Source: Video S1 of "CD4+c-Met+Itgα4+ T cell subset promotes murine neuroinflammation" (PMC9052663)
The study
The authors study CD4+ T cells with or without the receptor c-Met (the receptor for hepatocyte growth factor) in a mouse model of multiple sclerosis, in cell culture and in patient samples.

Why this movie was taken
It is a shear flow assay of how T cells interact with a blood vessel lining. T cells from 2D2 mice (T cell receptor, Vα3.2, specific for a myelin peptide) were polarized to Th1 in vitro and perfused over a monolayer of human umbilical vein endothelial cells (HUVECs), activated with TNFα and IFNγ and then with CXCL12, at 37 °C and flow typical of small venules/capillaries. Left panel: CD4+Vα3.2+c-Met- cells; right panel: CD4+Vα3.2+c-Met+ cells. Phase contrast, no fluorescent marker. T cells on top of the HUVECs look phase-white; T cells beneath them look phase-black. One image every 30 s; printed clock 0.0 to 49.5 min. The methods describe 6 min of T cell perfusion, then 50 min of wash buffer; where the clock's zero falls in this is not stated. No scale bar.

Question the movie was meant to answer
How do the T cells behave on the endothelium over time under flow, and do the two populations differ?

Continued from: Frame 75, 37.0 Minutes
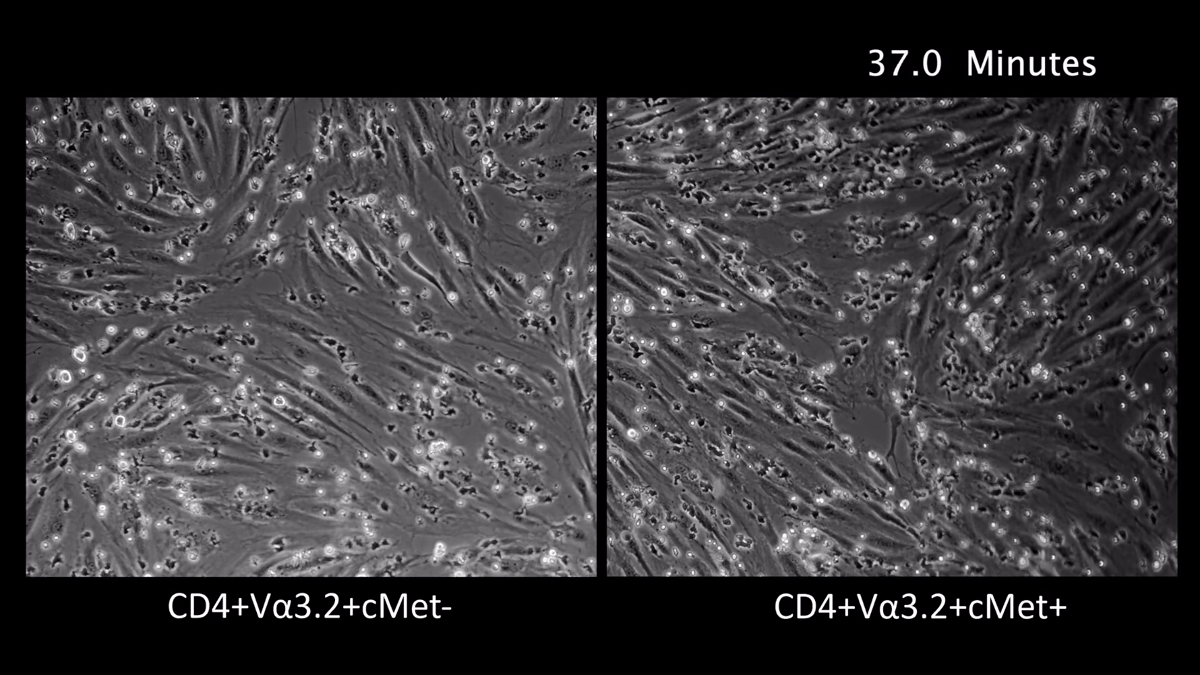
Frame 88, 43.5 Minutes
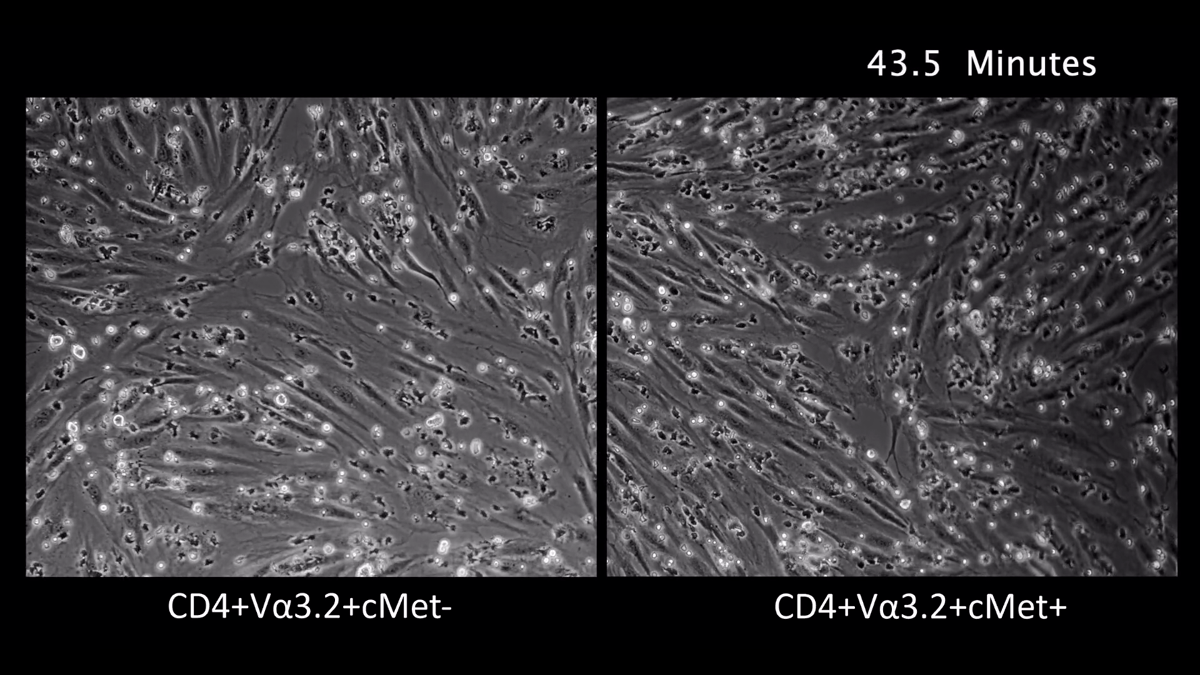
T cells beneath the endothelium are still crawling and regrouping in both populations, while the phase-white pool above changes little. On the c-Met+ side, dark cells gathered near the centre of the broad endothelial cell spread back into a row along it within about three minutes, whereas the neighbouring loose arc draws together into a compact group. The large patch left by the former knot also breaks up, leaving a tight cluster at one end and scattered cells beside it. Gathering is thus reversible and out of step between neighbours, so these cells are probably pausing around endothelial cell bodies, not settling there. Continued actin turnover and brief adhesions would allow this.

c-Met- cells likewise pack around endothelial cell bodies in the upper part of their field. A lower bright c-Met- clump loosens into separate round cells, probably as cell-to-cell contacts fail.

Many round cells remain in both populations. The c-Met+ endothelial gap shows no further widening, while the c-Met- gaps persist and the larger one is somewhat wider. Local endothelial retraction therefore affects both monolayers, but neither is failing as a whole.

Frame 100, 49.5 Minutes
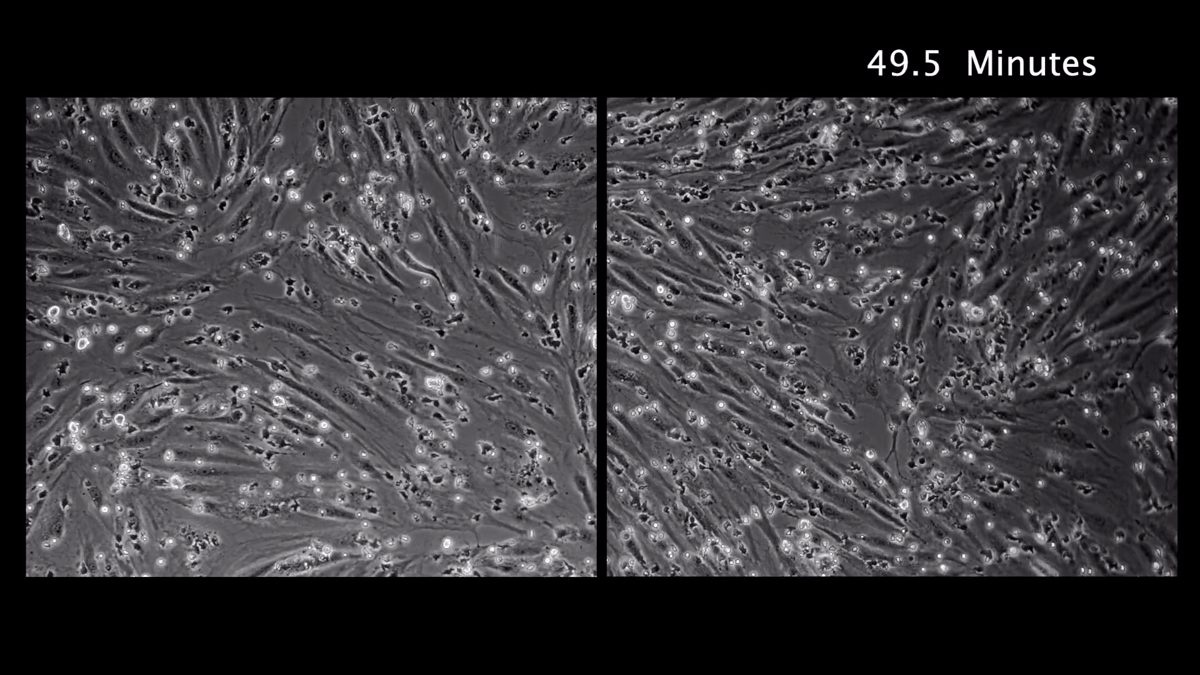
T cells end the recording in the same three states in both populations: firmly arrested on top, crawling beneath the endothelium, or weakly held and still being shifted by flow. c-Met- cells show the weak attachments best. One bright body is pulled along the flow axis into a neighbouring clump, which it joins by about 46.5 min; it then shifts further the same way and has gone by 48.0 min, leaving a few cells behind. Near the left edge of the c-Met+ field, a phase-white body slides along the same axis onto other cells and forms a compact clump. Late clumps therefore need no new delivery.

A large round c-Met- cell becomes smaller and angular in place, probably by flattening, but does not turn fully black. Dark cells keep regrouping: the c-Met+ row over the broad endothelial cell breaks up, and its neighbour reopens into an arc. The c-Met+ endothelial gap stays stable, and the c-Met- gaps remain.

Both populations therefore arrest, spread, cross and crawl beneath; any difference lies in proportions or speed, which needs tracking normalized to arrested cells.

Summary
Inflamed endothelium captures Th1 cells from flow and holds those that form enough strong bonds. In other studies, CXCL12 does this by activating T cell integrins, which bind ICAM-1 and VCAM-1; the movie shows none of these molecules. From 0.5 to about 6 min, T cells of both populations accumulate as round, phase-white cells and clumps, but turnover is high: in the first minutes only about half of them hold their places over 30 s. Streaks from passing cells fade by about 7 min, slightly later on the c-Met- side, and then more than four in five cells hold from frame to frame. The first cells turn phase-black during delivery, by about 4 min on the c-Met+ side and 5.5 min on the c-Met- side. Most of the change follows between about 7 and 17.5 min, when phase-white area falls by roughly 30 to 40% in both populations and phase-black, irregular bodies multiply. Actin-driven protrusion is the likely engine. From 17.5 to 49.5 min crossing appears slow. Dark cells keep shifting and regrouping, often around endothelial cell bodies, while many round cells stay on top, and a few clumps slide or detach. Both monolayers stay largely intact, with a few local gaps.

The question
The movie answers it partly. It shows the behaviour clearly: both populations arrest (2.5 and 5.0 min), change from phase-white to phase-black (compare 5.0 with 17.5 min) and keep moving and regrouping to 49.5 min. Single cells can be followed through the change: a c-Met- cell goes from white, through a dark tip and a shrinking white cap, to black between 3.5 and 5.5 min, and a c-Met+ cell in a small stack does so between 11.0 and 12.5 min. One c-Met+ cell darkens, turns white and darkens again (13.0 to 15.5 min), so darkening is not always final.

Whether the populations differ is not settled. More c-Met+ cells appear attached by 5.0 min. The number of dark cells does not differ consistently: by 17.5 min the two fields look similar or the c-Met+ field higher, depending on how dark a cell must be to count, and the fall in phase-white area is similar. Delivery, arriving aggregates, timing, focus and endothelial layout also differ, and there is one field per population. Tracking normalized to arrested cells, across replicates, is needed. In activated human CD4+ T cells, those with c-Met carried more integrin α4 and lost more adhesion to endothelium when it was blocked [PMC8322317], so blocking VLA-4 here would be a useful test.

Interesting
1. Dark T cells gather around endothelial cell bodies, then disperse, out of step between neighbours (15.0 to 49.5 min, clearest on the c-Met+ side). Local room or adhesion may make them pause there. In another study, T cells beneath endothelium crept through gaps between focal adhesions, and nuclei also shaped their paths [PMC5810271]. I am fairly sure of the regrouping, less of its cause, and some endothelial centres were granular from the start. Live confocal imaging with labelled T cells, endothelial nuclei and focal adhesions would test this.

2. Many cells in both populations stay round and phase-white throughout, even beside touching neighbours that cross. They may lack a signal for spreading, or their spot on the endothelium may be unfavourable. Persistence is clear, the cause unknown. Tracking single cells with viability, activation and CXCR4 labels would separate these.

3. A smooth endothelial gap is clear on the c-Met+ side by 6 min, grows several-fold to about 30 min and then stays stable; similar gaps open on the c-Met- side between about 30 and 37 min. T cells do not pour into them. Local contraction is plausible, with moderate confidence, and gaps in both fields argue against a link to c-Met. VE-cadherin imaging, T cell-free controls and ROCK inhibition of the endothelium would test it.

